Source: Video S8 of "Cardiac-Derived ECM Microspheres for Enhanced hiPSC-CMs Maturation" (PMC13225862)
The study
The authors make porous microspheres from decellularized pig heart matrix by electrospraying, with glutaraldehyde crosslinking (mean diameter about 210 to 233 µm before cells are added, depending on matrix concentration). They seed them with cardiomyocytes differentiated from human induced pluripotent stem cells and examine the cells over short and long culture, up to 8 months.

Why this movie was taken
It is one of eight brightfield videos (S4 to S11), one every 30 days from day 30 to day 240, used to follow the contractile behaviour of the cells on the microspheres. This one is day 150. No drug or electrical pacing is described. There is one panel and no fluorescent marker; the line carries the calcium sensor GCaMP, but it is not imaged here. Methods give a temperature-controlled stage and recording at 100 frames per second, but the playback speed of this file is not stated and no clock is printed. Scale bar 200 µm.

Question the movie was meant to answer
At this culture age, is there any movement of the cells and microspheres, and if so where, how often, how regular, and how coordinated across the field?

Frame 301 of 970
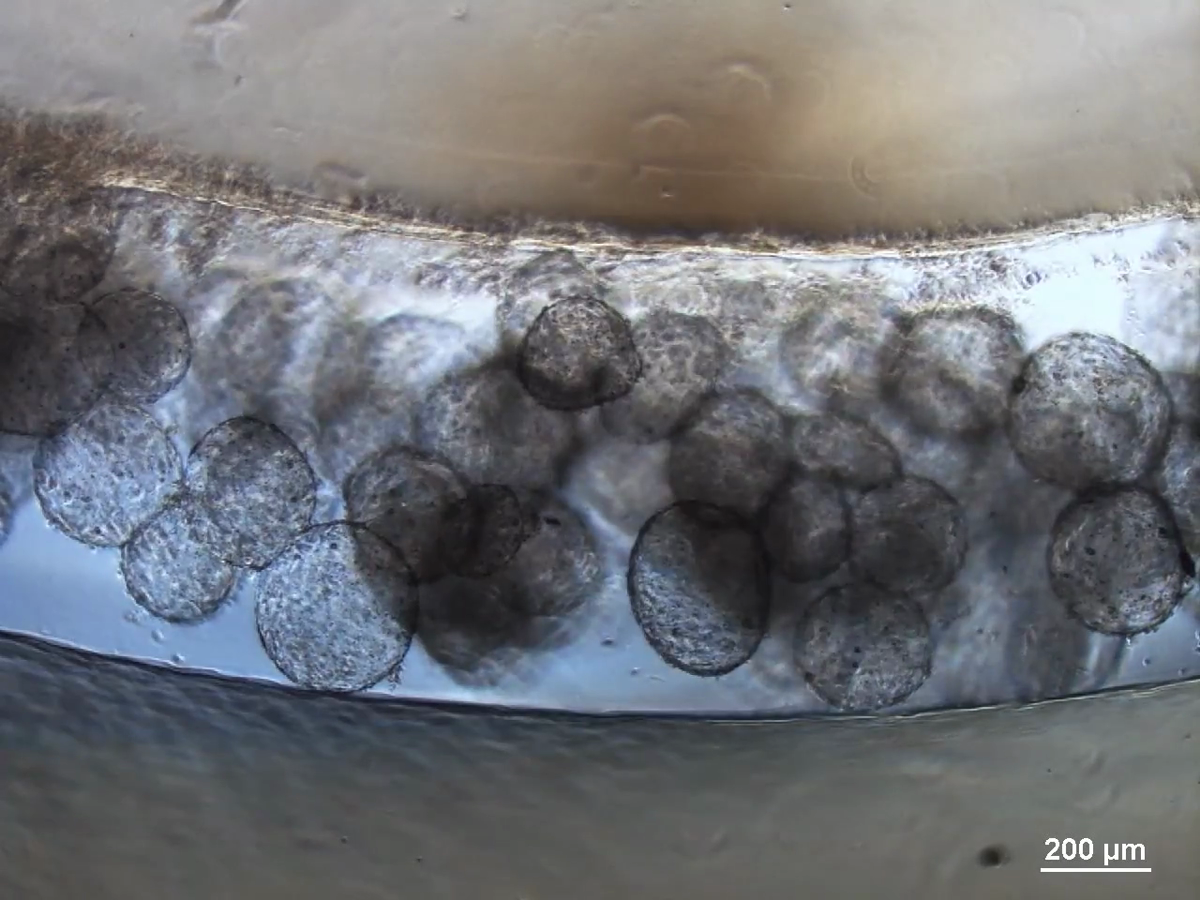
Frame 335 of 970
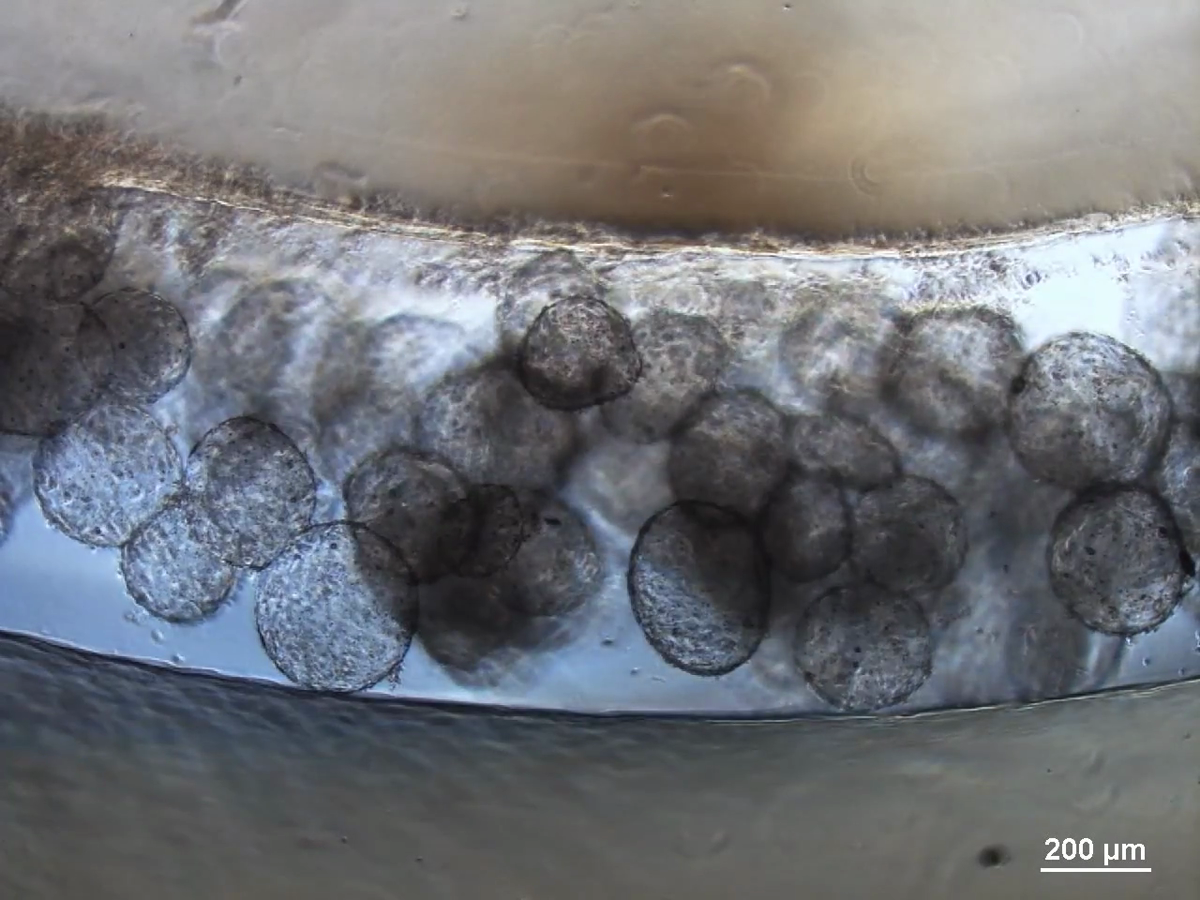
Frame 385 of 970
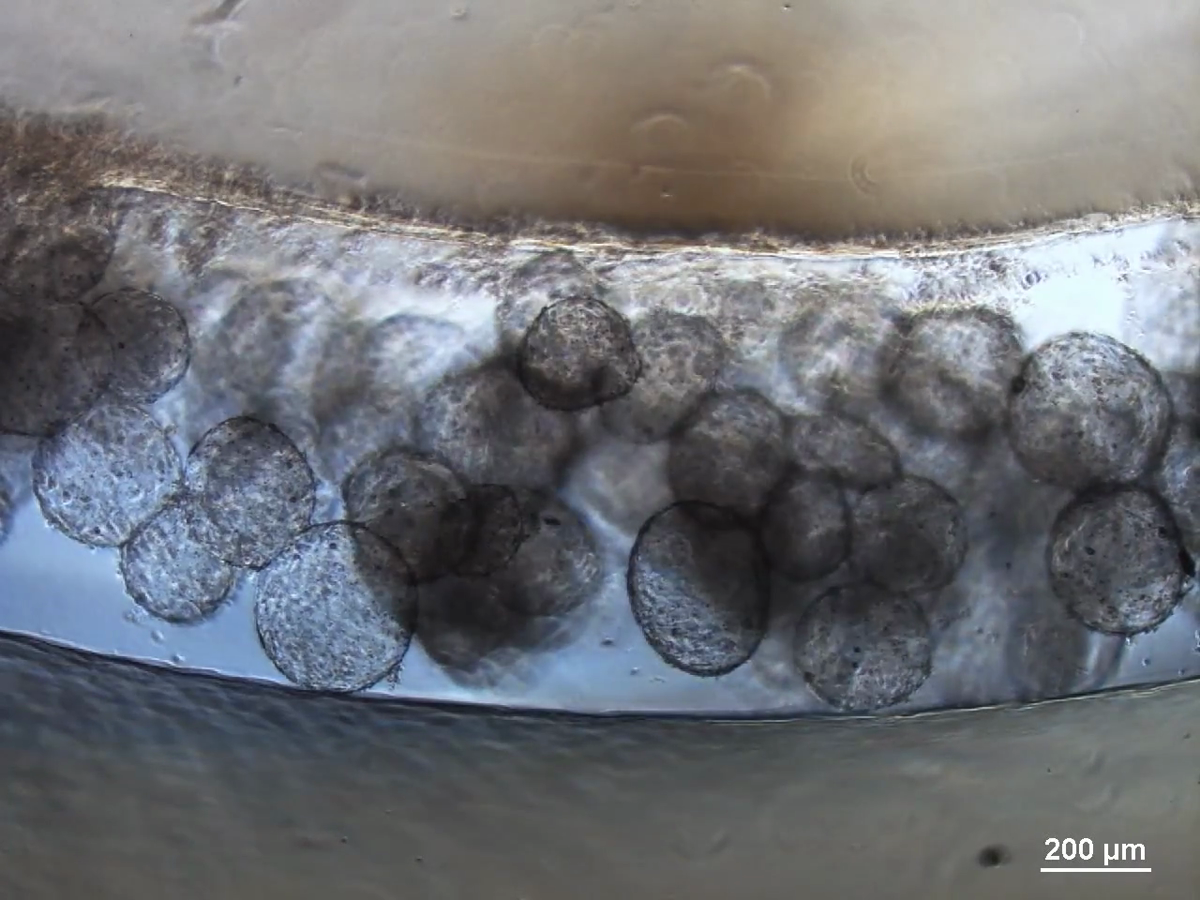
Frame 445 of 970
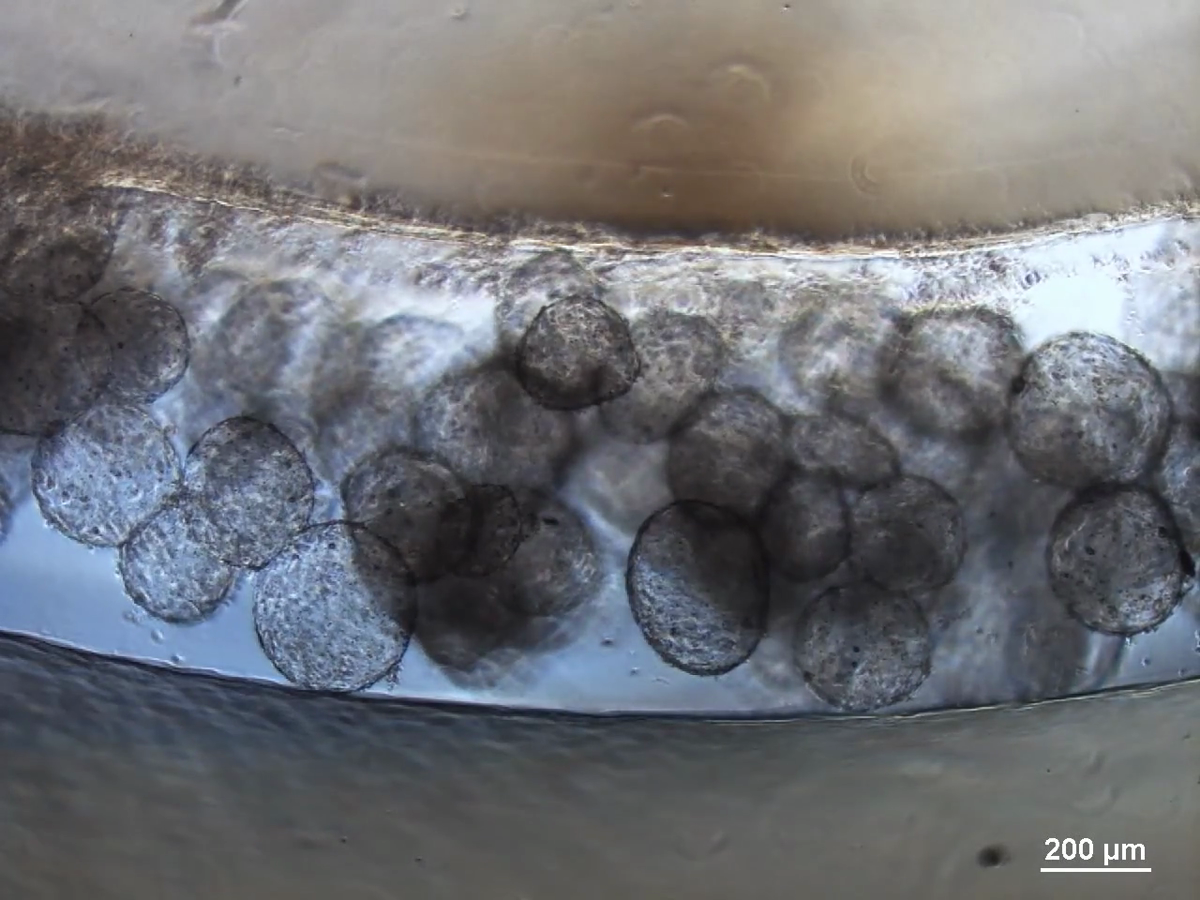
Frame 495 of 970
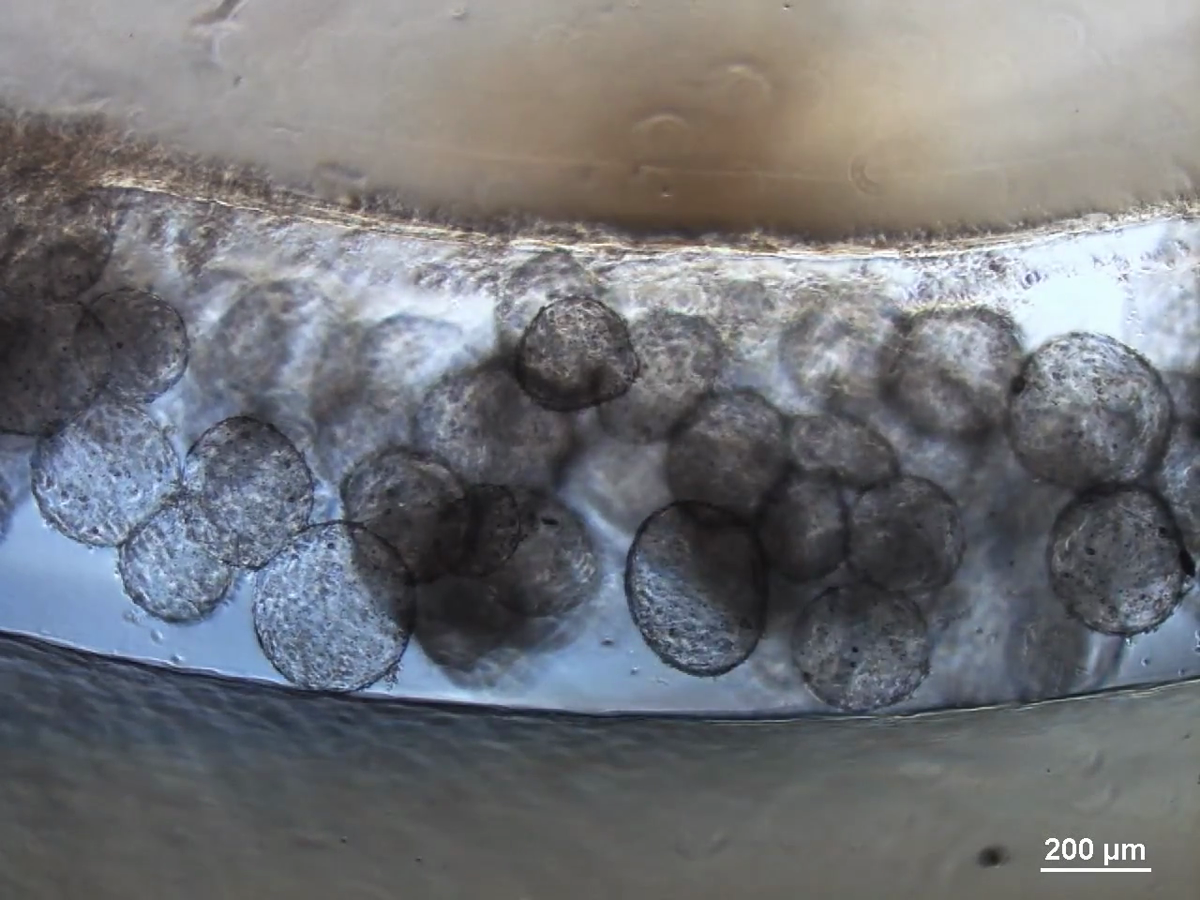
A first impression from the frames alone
The right-hand pacemaker waits longer after some captured beats than its free-running interval. Seen: when firing alone, the right repeats at about 23 to 26 frames (199 to 223, 529 to 554 to 578 to 601, 871 to 895), with one uncertain longer gap near 500 to 529. Between captured beats it stays silent for about 28 to 32 frames without a beat of its own (288 to 317, 317 to 345, 815 to 845, 935 to 967). The notes explain the silence as the centre arriving first, but at 30 to 32 frames the right should already have fired. Inference: a beat triggered from the centre may reset and suppress the right-hand pacemaker (overdrive or electrotonic suppression), making episodes of following last longer and giving the system two modes, captured and free. The first spontaneous beats after captured ones, such as 425 to 451 and 845 to 871 (about 26), are only slightly late, so the effect may be small or variable.

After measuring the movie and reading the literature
Side pacemaker may wait longer after triggered beats
In one movie of heart-cell-covered beads at day 150, a faster-beating patch tended to fire its own next beat slightly later after a neighbouring patch had triggered it, although no single wait was longer than its longest free one.

The tests that would decide this finding could not be run: nobody stimulated the centre and stopped, there is no voltage signal, and only every second frame is available. Slow drift of the right-hand focus is also not fully excluded. What follows concerns one movie, five runs of capture with a visible start, and five escape beats.

Two regions beat in this field: a large centre-left group and a pair of beads at the far right. I timed 35 centre and 40 right beats; displacement gave the same order. The right is faster when firing alone, 24.2 ± 2.0 frames against about 28 for the centre. It creeps ahead until a centre beat lands about 9 frames or more after its own contraction and excites it again, in 5 of 5 such cases. It then follows for two to eight beats and breaks away.

The reader's long intervals are in the pixels: 30-31.5 frames at 286-316, 814-844 and 934-965.5. But free intervals span 19.7-28.2, the doubtful 499-529 gap is real, many captured intervals are only 23-26, and the silence that matters ends when the centre fires, at most 28.1 frames. None of 20 post-capture waits exceeds the longest free one. So the right was not silent beyond its whole free range; it was silent beyond its average.

Because capture cuts the wait short, I treated captures as censored. The right fired alone 5 times after capture where 12 were expected (permutation p about 0.001, circular-shift p 0.026); estimated waits are 27.7 and 24.2 frames (difference 3.3, 1.5-5.9). Replaying the centre times without lengthening gives too few captured beats if cycles are independent (P<=0.024), but strong drift with a slower assumed period reaches P=0.14. All five escapes lie within the free range, and the slower rise of spontaneous beats may bias them.

The lengthening is probable, not proven. 'Overdrive suppression' is a poor name, since the driver is slower than the focus. The simplest reading is a reset with travel time into and out of the focus. Captured beats do enter from the left, but the focus was not located and that travel time was not measured, so the mechanism is inference.

No other opened movie has a second focus to test. Fig. 6A plots the right bead as ROI 2, while the text calls the beads synchronized. Spheroid phase-response work already contains reset, refractoriness and in-and-out lag, and implanted tissues lock intermittently. This is a new example of known oscillator behaviour.

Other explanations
1) Slow drift of the right focus, captured because it is in a slow spell: about 25%, NOT excluded. For: classes come in runs; serial correlation of free intervals 0.25; circular p only 0.026; with drift rho 0.8, mean 25.2 and 3-frame delay the unlengthened model reaches P 0.11-0.14 for the count and 0.21-0.23 for an 8-beat run. Against: 5 of 5 runs with observed start follow free intervals of 22.3-24.5 frames; rho 0.8 with mean 24.2 gives P 0-0.032.
2) Landmark or sampling bias: about 12%. Spontaneous beats ramp more slowly, so their half-rise comes late relative to captured beats. Moving it 1-3 frames earlier shortens the escapes to about 20-26 frames; the fitted mean then rises (27.8-28.7), but only because the fitted spread widens, so this test does not remove the bias.
3) Overdrive suppression proper: about 8%. Against: the driver is slower than the focus; escapes show no clear rise with run length (after runs of 2, 3, 4, 8 captured beats: 26.2, 25.2, 24.3, 26.7), n too small to settle.
4) Slowing of the whole field: about 2%. Centre cycles 27.7 when the right follows, 28.1 when it leads, p 0.62.
5) File-time artefact: about 3%. Other movies hold repeated pictures; kept S8 frames have no duplicates and the exposure jumps near 218, 489 and 791 miss the long captured gaps. Single dropped frames cannot be excluded.
6) Mechanical or electrotonic inhibition: not testable in brightfield; counted with the phase-response part.

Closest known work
Nearest: PMC12900431 (opened): optogenetic phase response curves of hiPSC-CM spheroids (early stimuli neutral or prolonging, late ones shortening) and a modulated-parasystole model with refractory period and total conduction time into and out of the focus. Same: reset, refractoriness, in-and-out lag, entrainment. Left as new: only the setting (two spontaneous foci on ECM beads at day 150) and the censored estimate of the wait after capture.
PMC12477673 (opened): mini-EHTs in rabbit heart show drifting delay, a few locked beats, then drift. Differs: much faster host, field-effect coupling; post-capture waits not found in passages read.
PMC8178324 (opened in part): joined cardiomyocyte clusters settle at intervals longer than either original. Differs: stable synchrony.
PMC5684290 (abstract only): modelled coupled cells follow the more stable, not the faster, rhythm.
PMC4332283 (abstract only): recovery-cycle lengthening after rapid pacing in guinea pig.

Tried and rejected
Two scripts failed on errors, replaced by direct cross-correlation and own log-rank code. Centre displacement amplitudes are unreliable because the bead changes shape; used only for timing. Background jumps were too noisy to list cleanly except the large ones. Field-wide slowing tested and rejected. Locating the right focus failed: two measures disagree on which right bead leads. The landmark-shift fit was run but does not settle the bias. Digitising ROI 2 in Fig. 6A was not attempted (about one pixel per second). Searches for post-pacing interval and for embryonic-aggregate phase resetting returned no closer experimental paper than PMC12900431. S5, S7 and S9-S11 could not test the claim.

